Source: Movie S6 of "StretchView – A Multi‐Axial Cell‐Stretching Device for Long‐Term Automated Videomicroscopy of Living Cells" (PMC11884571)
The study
The authors build a vacuum-driven silicone (PDMS) device that stretches a thin, collagen-coated membrane carrying cultured cells while they are imaged on an inverted microscope, and test it on MDCK (dog kidney epithelial) cells.

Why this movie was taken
It is part of the cell-shape analysis. A confluent MDCK monolayer is under 5% cyclic radial stretch (equal in all directions), period 20 s (10 s stretched, 10 s relaxed). Single panel: phase contrast in grey, with magenta outlines drawn by software (Cellpose in TrackMate) around each detected cell; magenta is not a stain. For this analysis, images were registered to a cell junction near the centre and cropped to about 165 µm across. Stated frame interval 30 s (the methods give 50 s for the related figure). The clock, top left, runs 00:00 to 07:12; the caption says minutes, but the frame count and interval fit hours:minutes. Scale bar 50 µm.

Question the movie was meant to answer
What happens to the outlines, size and shape of individual cells in the monolayer during cyclic radial stretch?

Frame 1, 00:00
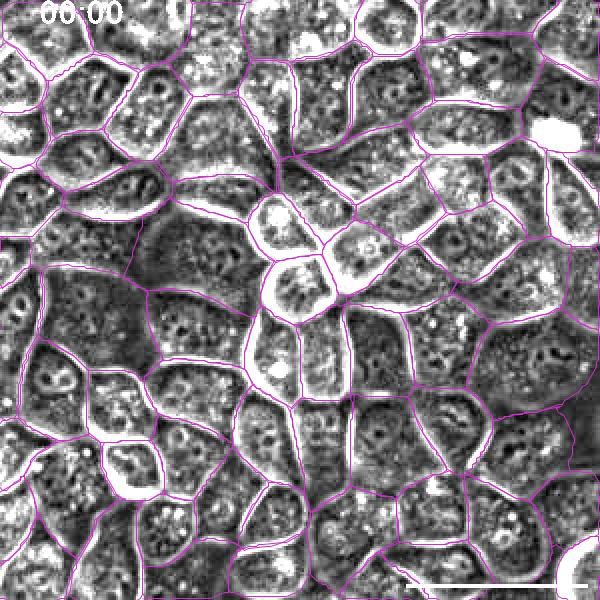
This is a confluent MDCK monolayer, a kidney epithelium whose polygonal cells meet edge to edge with no obvious gaps. In MDCK cells generally, E-cadherin junctions couple neighbouring actomyosin networks, tight junctions seal the layer, and integrins grip the collagen beneath, so membrane strain reaches each cell through its base and its neighbours. A 5% equibiaxial stretch should enlarge the substrate area by about 10% without favouring any direction. Cells could follow this elastically within each 20 s cycle, while junction remodelling, rearrangement, division or extrusion would reshape them over minutes to hours. Tracking outlines tests which of these dominates.

At the start, the cells already differ widely in size and shape. Broad, dark, flat cells with visible nuclei and nucleoli lie beside elongated cells and a central cluster of small, compact cells with bright phase halos. Those halos suggest taller or rounder cells; the roundest, with dark texture inside, could be preparing to divide, but crowding or early extrusion would look similar. Many cells contain bright granules, probably vesicles or lipid droplets. The software outlines mostly follow the phase-bright borders, so they report cell shape reasonably well, though less certainly where thin cells show faint edges. One frame cannot reveal whether the layer is stretched or relaxed.

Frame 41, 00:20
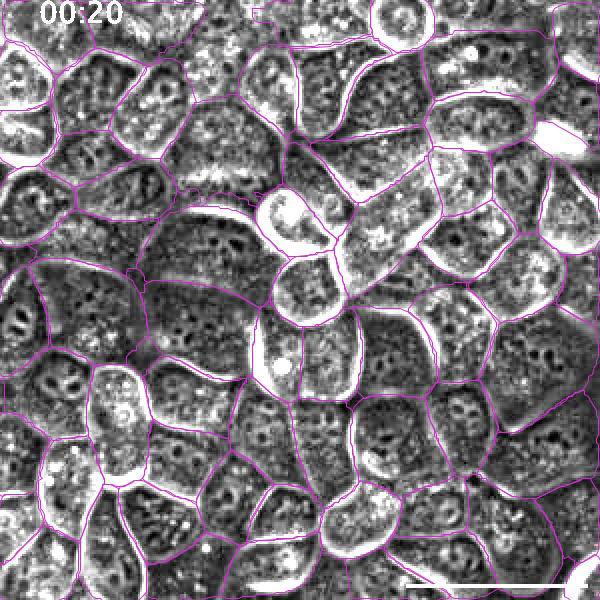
Over 20 minutes of cycling, the monolayer stays confluent while neighbouring cells trade height for spread area. One broad, flat cell low on the left and another at the lower centre draw in their edges, becoming rounder and gaining bright halos. The compact cell beside the first loses its halo and flattens. Opposite changes side by side, accumulating over minutes, cannot come from equibiaxial strain alone. They probably reflect local imbalances in actomyosin tension and adhesion, though without an unstretched control they cannot be attributed to stretch.

That flattening cell now shares an outline with its neighbour above, as does a pair beside the central cluster. Fusion is unlikely: their borders probably became too low in contrast to segment, and the pair below the cluster is repeatedly merged and split again. Such sudden area jumps should be discounted.

The round central cell has not divided and its halo has thinned, weakening the mitosis reading. I see no clear division or extrusion.

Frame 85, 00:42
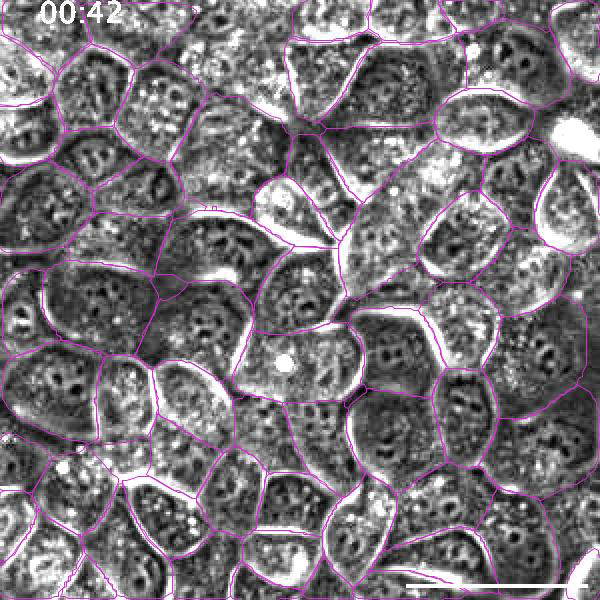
Individual cells spread and round up reversibly while the monolayer stays closed, so height and area are probably being traded locally and repeatedly. The round central cell spreads into a broader, angular cell, losing most of its halo and showing nucleoli; that effectively rules out mitotic rounding at this stage. The compact bright cell above it also dims. The lower-centre cell that had rounded up lengthens into a tapered shape between its neighbours, while a polygonal cell right of the cluster becomes a smooth oval with a continuous halo. Low on the left, one dark cell expands as a neighbour brightens and rounds.

Cells probably round when cortical tension outweighs adhesion and spread when protrusion or pull from neighbours prevails. The drift over minutes fits this better than elastic strain.

The earlier segmentation caution holds: the shared outline low on the left flickers and is now split again, while the pair below the cluster merges around an unchanged bright granule. I see no clear division or extrusion.

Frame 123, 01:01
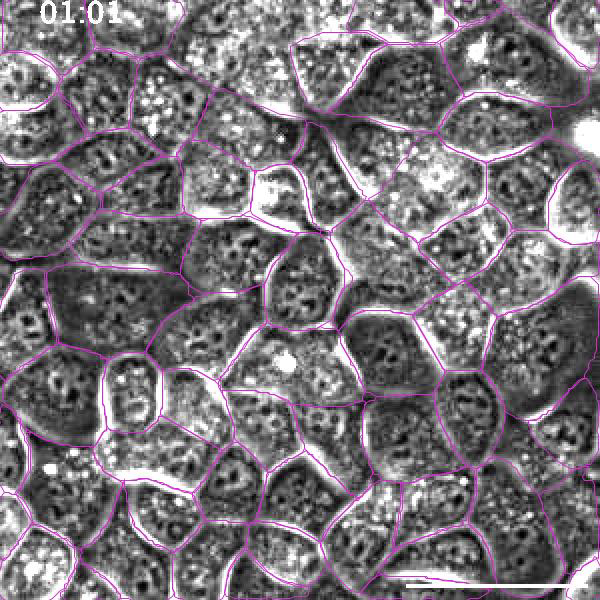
The monolayer keeps trading height for spread area, and several cells now reverse earlier shape changes. The smooth oval cell right of the cluster becomes angular again as its halo thins. The central cell draws in its broad base into a narrower, rounder form with stronger edge halos. Above it, the compact cell brightens again and contracts from a teardrop towards a smaller, boxier shape. It could be an early extrusion candidate, but it remains flanked by neighbours in the layer.

Reversals in both directions, with neighbours out of step, suggest fluctuating actomyosin tension and adhesion rather than a uniform elastic response or permanent flattening.

The long outline right of the centre abruptly becomes two, and the broad one to the upper left later does too. Neither shows mitotic rounding beforehand, so I read these as existing borders gaining contrast, not divisions. The lower half of the first then merges with its thin neighbour in the outlines, again arguing for segmentation error.

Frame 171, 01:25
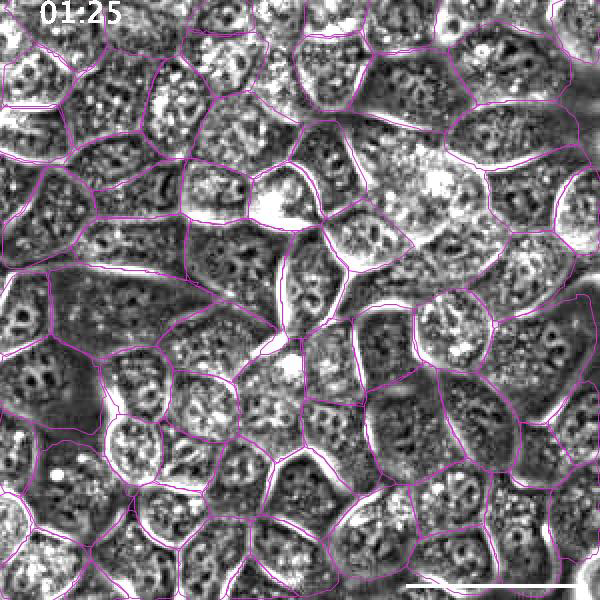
The monolayer stays closed while cells press into one another's space, so neighbour contacts are now remodelling as well as cell heights. The central cell narrows to a taper as the flat cell on its left pushes down along its flank. The cell below that flat neighbour keeps little more than a corner of its former contact with the central cell, and a bright wedge appears at this corner. Junction shortening under actomyosin tension, possibly leading to neighbour exchange, would explain this, but no completed exchange is visible.

Right of the centre, a granular polygonal cell gradually becomes nearly circular with a full halo. Cortical contraction fits, and mitotic entry is possible, though no condensed chromosomes are evident. The compact bright cell above the central cell broadens again, weakening the extrusion reading, while the narrow rounded cell low on the left spreads into a polygon.

The broad cell beneath that one abruptly gains an internal border without prior rounding, so a revealed existing border seems likelier than division. The large merged outlines right of the centre are probably segmentation errors.

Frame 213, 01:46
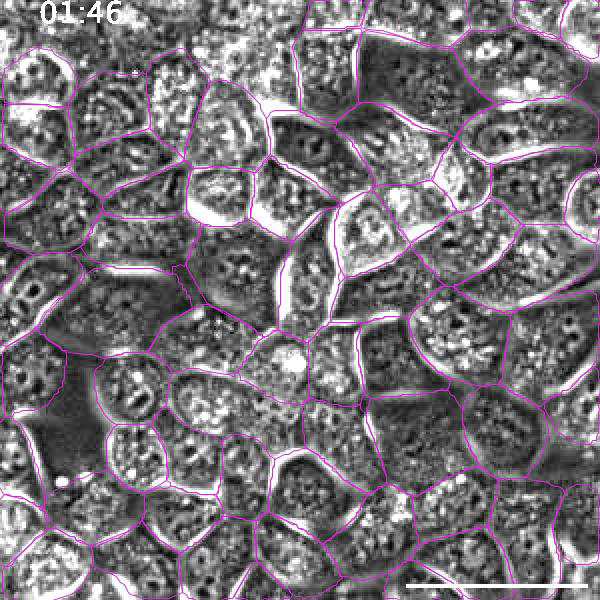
The monolayer keeps remodelling locally, and cells that had rounded spread again without dividing. The near-circular granular cell right of the centre broadens into a polygon and loses most of its halo, which argues against mitotic entry. Below it, a dark bean-shaped cell rounds up as its left neighbour spreads and flattens. The compact bright cell above the central cell also flattens, so extrusion now looks unlikely.

The bright wedge at the central cell's lower tip shrinks, and the flat left neighbour's corner now appears to touch the granule-bearing cell below. That would complete a neighbour exchange, but the contact is tiny and needs to persist.

Low on the left, the large dark cell draws its nucleus-containing body inward, leaving a smooth dark area outside any outline. This could be a very thin lamella or a small gap, so "closed" is now less certain here.

The large merged outline above right repeatedly resolves into three cells and fuses again, confirming segmentation error.

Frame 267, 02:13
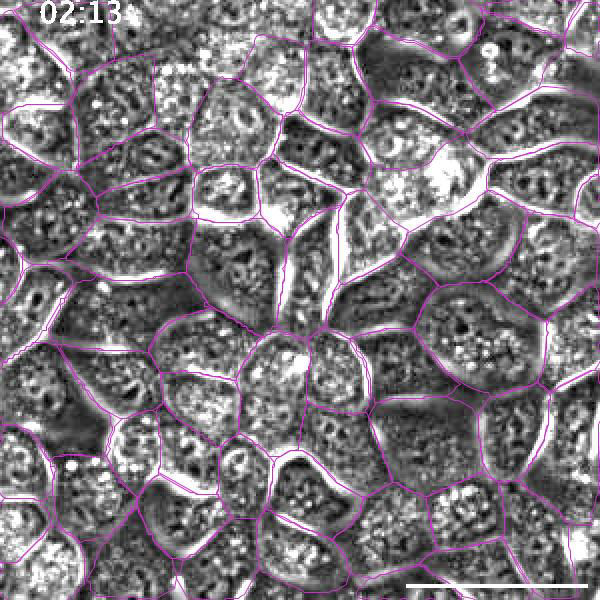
The monolayer is changing neighbours as well as shapes. The granular cell right of the centre enlarges steadily, and its right neighbour becomes narrower and brighter. Its nucleus keeps clear nucleoli, making mitotic entry still less likely. Above it, the elongated cell draws in its tapered end and becomes more compact.

Where these cells almost met at a point with two others, the granular cell and the one above it gain a border that persists and lengthens to roughly 14 µm. This fits the lengthening phase of a neighbour exchange, and is stronger evidence than the tiny contact at the central cell's tip. Unequal junctional tension and cell spreading probably drive it; equibiaxial strain alone would not select this border.

Low on the left, the neighbouring cell spreads into a wedge and the nucleus-bearing cell's outline now takes in the rest of the smooth dark area. A thin lamella now seems likelier than a gap, though a small gap closing remains possible.

The enlarged outlines of the bright-granule cell and the compact bright pair are probably segmentation merges. I see no division or extrusion.

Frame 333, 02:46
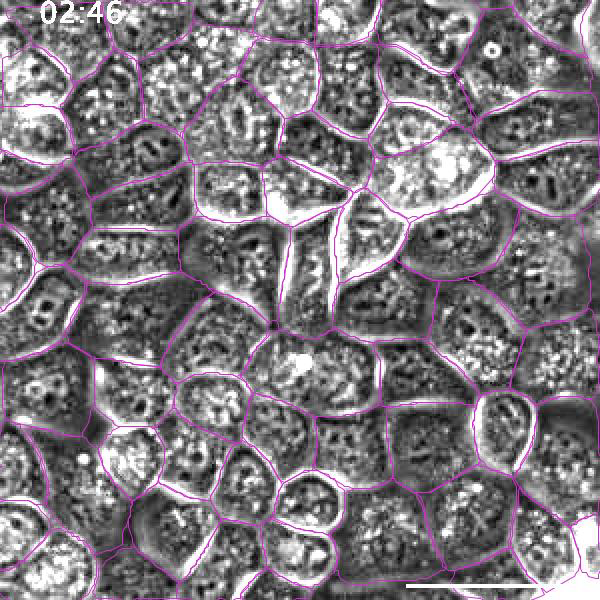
The monolayer redistributes space locally: one cell rounds while its neighbours spread. Right of the centre, the tapered cell below the granular cell contracts over about half an hour into a small oval with a full halo, its left edge brightening first. Its right neighbour spreads and flattens beside it, and the granular cell below also broadens. The large granular cell above gives up its earlier width while its right neighbour widens. Raised cortical tension plus neighbour spreading would explain this; mitotic rounding is possible, but no condensed chromosomes are clear.

The border this large granular cell gained with the cell above persists, supporting a neighbour exchange.

Low on the left, the nucleus-bearing cell retracts and the cell below advances into the smooth dark area, leaving a small remnant, still ambiguous between lamella and gap.

Below the central cluster, the pair's outlines merge and split while a cell beneath becomes separately outlined: segmentation again. A very bright body at the lower-right edge could be rounding or extruding, but is mostly out of view.

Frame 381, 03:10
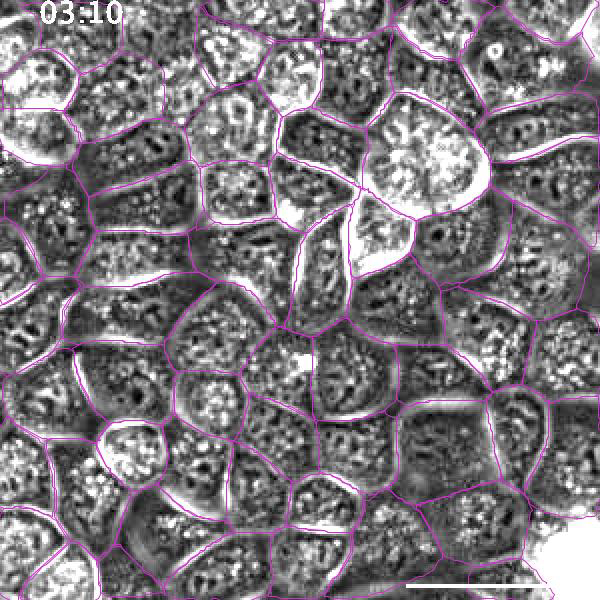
The monolayer's new neighbour contact is now being withdrawn. The border that the granular cell right of the centre had gained with the cell above shortens from about 10 µm to roughly 5 µm, as the broad right neighbour and the dark cell below the central cell draw closer. The outlines flicker here and no reverse exchange is complete, but the earlier exchange now looks reversible rather than settled. Fluctuating junctional tension would explain that.

Cell heights change in opposite directions too. The central cell contracts into a smaller, much brighter form, and the compact pair above bulges with a thick halo; their repeated merging and splitting is segmentation, not fusion. The small oval cell spreads again with a thinner halo, arguing against mitotic rounding. The lower cell of a rounded pair at the lower centre also flattens. Low on the left, a cell widens toward its nucleus-bearing neighbour.

The very bright mass at the lower-right edge enters further and appears to enlarge. It could be a rounded cell cluster, a dome or detached material; saturation prevents a choice. I see no clear division or extrusion.

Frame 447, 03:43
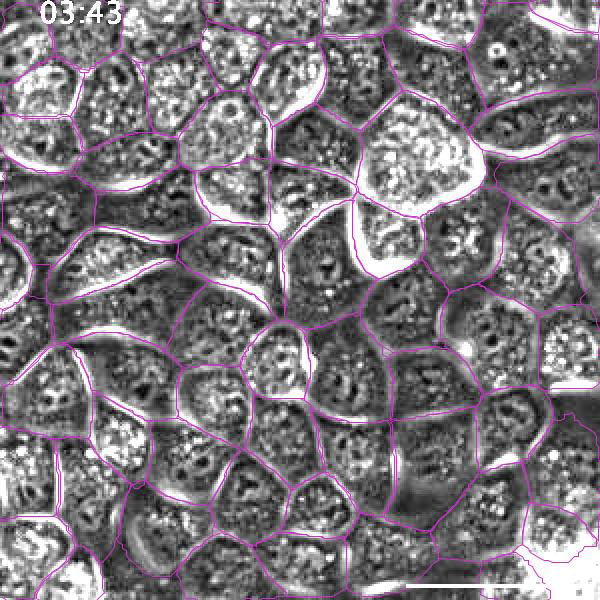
The monolayer again trades height for spread area cell by cell. The granular cell that was round with a thick halo low on the left starts thinning its halo about ten minutes in, then becomes an angular polygon wedged between its neighbours. It shows no division, which argues against mitotic rounding. Meanwhile, the bright-granule cell below the centre draws in to a small, haloed oval, and the narrow cell to the left of the bright central cell spreads into a broad polygon. Local changes in cortical tension and neighbour pull would fit these out-of-step changes.

My reading that the new contact right of the centre was being withdrawn looks premature: it lengthens again from about 5 µm to 8 µm, so this junction fluctuates. To the left, a rectangular cell becomes lens-shaped, halving its end contact with its right neighbour to about 5 µm, possibly an early neighbour exchange.

The saturated lower-right mass recedes and a granular body resolves at its edge, favouring tall or rounded cells, though dome or debris remains possible. I see no division or extrusion.

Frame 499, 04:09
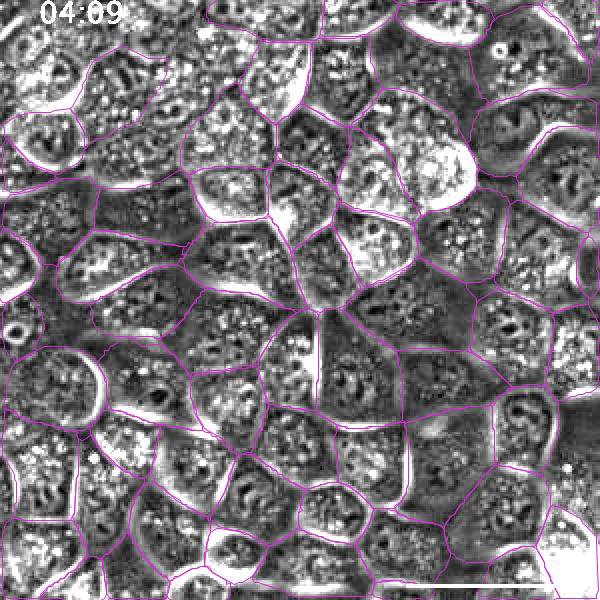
One cell at the lower edge divides, while two others lose their interphase nuclei and appear to enter mitosis. The lower-edge cell is broad and flat, with no clear nucleoli by 03:46. Two opposed dark arcs, probably separating chromosome sets, lie about 10 µm apart at 03:48 and 14 µm at 03:51. A bright furrow follows, and by 03:55 two small haloed cells with dark, compact centres occupy its place. In MDCK cells generally, mitotic cells round up against their neighbours (PMC4696517); this one gains its strong halo only as it splits.

At the left edge, a polygonal cell becomes a smooth disc from about 03:56 and loses its nucleoli. By 04:08 a dark bar about 7 µm long crosses its centre, which fits a metaphase plate. Just above it, a flat cell's outline pulls in, leaving dark unoutlined space, either thin lamella or gap.

The flat cell left of the bright central cell loses its nuclear outline around 04:00 and shrinks from about 540 to 240 µm² as its neighbours spread. Its border with the cell beneath shortens from about 16 to 6 µm. Mitotic contraction would explain this, and a neighbour exchange could follow.

The bulging compact pair resolves into two outlines, supporting segmentation merging. Upper-left outlines disappear as borders lose contrast.

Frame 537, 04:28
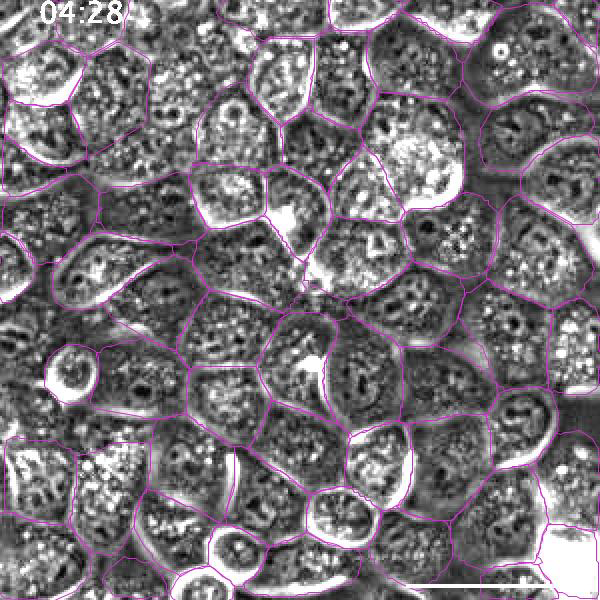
The monolayer divides one cell at the left edge and probably a second at its centre, within minutes of each other. In the left disc, the central dark bar splits at about 04:14 into two opposed arcs, about 11 µm apart at 04:15 and 14 µm at 04:17, which fits anaphase. By 04:18 a furrow lies between them. One daughter contracts into a haloed sphere about 14 µm across with a dark, curved nucleus, briefly holding a thin process. The other flattens as granular cytoplasm over the rest of the parent's area. The sister cells therefore take very different heights.

The flat cell left of the bright central cell shows two parallel dark bars about 8–9 µm apart at 04:13 and 13 µm apart by 04:17, also fitting chromosome separation. At 04:15 its lower half contracts into a very bright body about 19 by 14 µm, which breaks into irregular streaks two to three minutes later. Division with strong cytokinetic blebbing would explain this sequence. The daughters are hard to trace: the upper bar ends up beside the central cell, whose outline broadens over that space, while bright residue and a small patch remain below. Loss of one daughter by death or extrusion is possible, but nothing marks it. Whether stretch influenced either event cannot be told.

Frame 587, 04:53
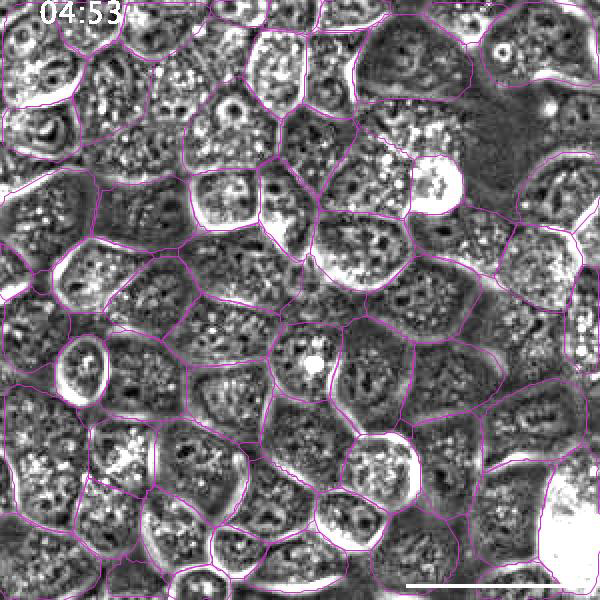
The new daughter cell near the left edge begins to spread while another part of the monolayer rounds up. The daughter's sphere enlarges from about 14 µm across to an oval of 14 by 19 µm and its halo thins, as expected when a cell leaves mitosis and re-adheres. Its flat sister remains low beside it.

Above and to the right of the central cell, the bulging bright cell of the compact pair resolves between 04:40 and 04:44 into flat, granular cytoplasm and a small bright body at its lower edge, which becomes a sphere about 14 µm across. Two overlapping cells may have separated, with one squeezed upward. A division is also possible, since the sphere matches the left-edge daughter in size and halo, but I see no clear pair of chromosome bars. Early extrusion cannot be excluded.

To its right, a cell draws back its granular body, and the dark unoutlined strip beside it widens from about 5 to 20 µm. This could be a stretched thin lamella or a real gap; phase contrast cannot tell.

At the central division site, the bright residue fades, and low, granular cytoplasm fills the patch. It could be a flat daughter or cytoplasm spreading in from neighbours.

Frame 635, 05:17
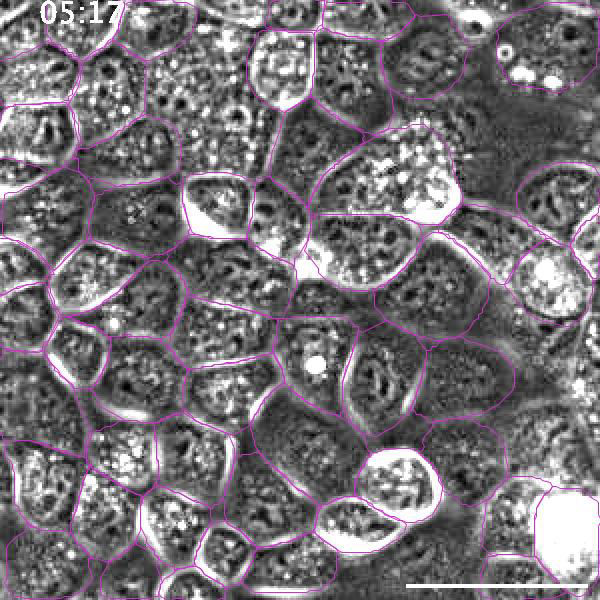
The monolayer draws two rounded bodies back into its sheet by spreading. The left-edge daughter flattens from a haloed oval into an angular polygon between its neighbours, and its flat sister, now with a clear edge and nuclear texture, lies beside it. Recovered adhesion after division would explain this. The sphere above and to the right of the central cell stays compact until about 05:01, then loses its round form. By 05:09 it is continuous with the granular cell on its left, and one outline encloses both. Re-spreading or overlap seems likelier than fusion, and extrusion is now doubtful.

At the central division site, a bright body returns at the cell corner by 05:05. Just beneath it, a small flat cell about 20 by 10 µm has its own outline. These may be the two daughters, one rounded and one flat, but I could not follow either continuously; cell residue or an edge bulging upward could also make the bright body.

At the lower centre, a granular cell rounds to about 22 µm with a full halo; mitotic entry is possible, but no condensed chromosomes are clear. To its right, a flat cell keeps its elongated nucleoli while its borders fade, so its vanishing outline is a segmentation loss.

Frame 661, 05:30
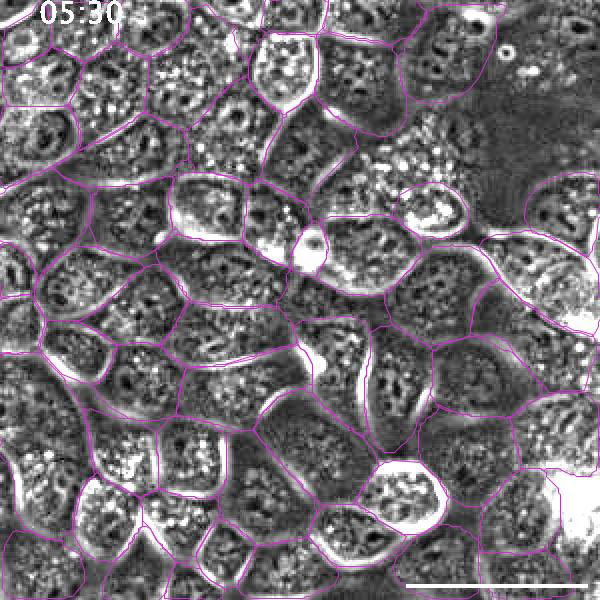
The compact pair above and to the right of the central cell separates again. Between 05:22 and 05:26 a rounded body resolves at the bulging mass's lower right edge, becoming a haloed oval about 20 by 15 µm, while the granular cell beside it flattens and loses its halo. This repeat supports two overlapping cells trading height rather than fusion; extrusion remains unproven.

At the central division site, the bright material becomes a compact body about 9 by 14 µm with a dark centre, above the small flat cell. A rounded daughter still attached to the layer would fit, but so would a dying cell or retained residue; phase contrast alone cannot identify it.

The flat cell at lower right spreads outward and its far edge brightens as it meets its neighbours, probably through protrusion and renewed contact. Below the centre, the bright granule ends up at its cell's left border as that cell narrows, so it may lie on or between cells. The rounded lower-centre cell stays haloed without visible chromosome condensation or division.

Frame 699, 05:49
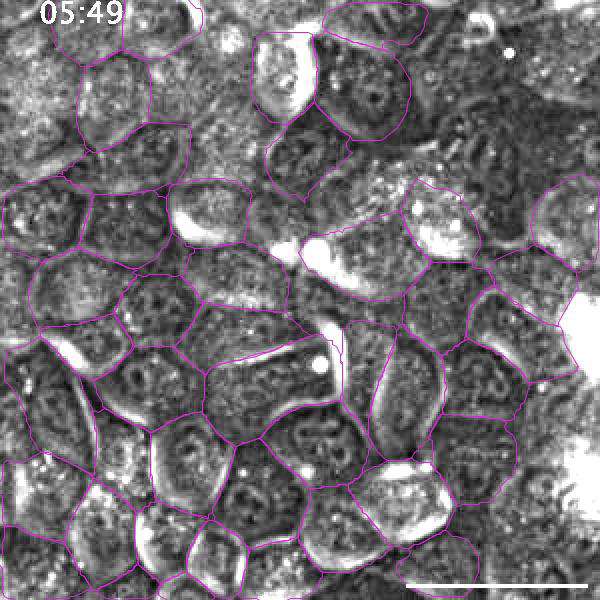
One cell rounds up sharply at the right edge while its neighbour spreads. The bright broad cell there resolves by 05:36 into a pale rounding body and a flat, granular cell. By 05:40 that body is a sphere about 23 µm across with a thick halo, still present at 05:46. Raised cortical tension fits; mitotic entry or early extrusion is possible, but no condensed chromosomes or division is visible.

The lower-centre cell loses much of its halo and becomes angular by 05:46, weakening the mitosis reading. The compact pair's oval blends back into its granular neighbour, so its rounding again looks reversible. Below the centre, the bright granule is left over the left-hand cell as the border moves past it, suggesting that it lies on top of the layer. The dark-centred body at the central division site persists.

At 05:49 an uneven focus shift erases many outlines, so those losses are not cell loss. Faint nucleus-like texture in the dark upper-right space favours a thin cell over a gap.

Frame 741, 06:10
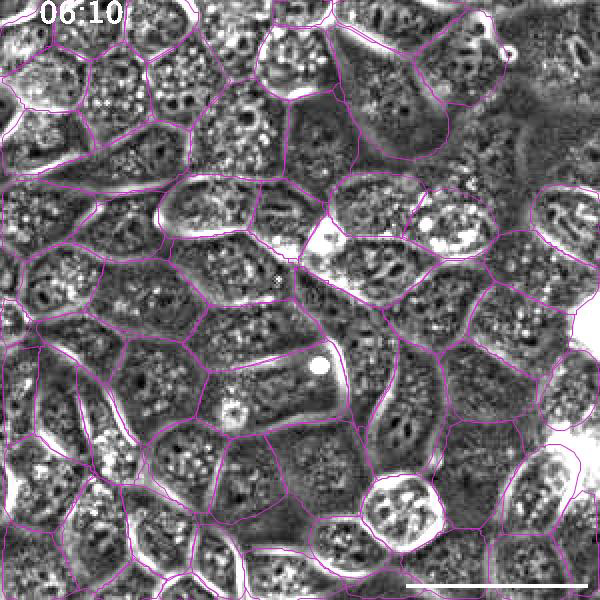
The lower-centre cell rounds a second time. It draws in from about 28 to 22 µm across, mostly after 06:00, to become a disc with a full, bright halo. Renewed cortical contraction fits, so I discounted mitotic entry too early, though its coarse, lumpy interior shows no clear condensed chromosomes and it has not divided.

Above the central cell, a flat cell lengthens into a teardrop and advances roughly 5–10 µm into the dark space, while its right neighbour becomes a distinct polygon. Cells spreading and regaining contact probably explain this.

The compact pair separates again after sharing an outline at 06:00. At the central division site the bright, dark-centred body persists, wedged among its neighbours, so it remains either a small attached cell, perhaps a daughter, or dying material. Below it, two outlined areas become one as an internal halo fades; spreading or segmentation merging is possible.

Along the lower-right edge, granular haloed cells emerge from the saturated mass, supporting tall or rounded cells.

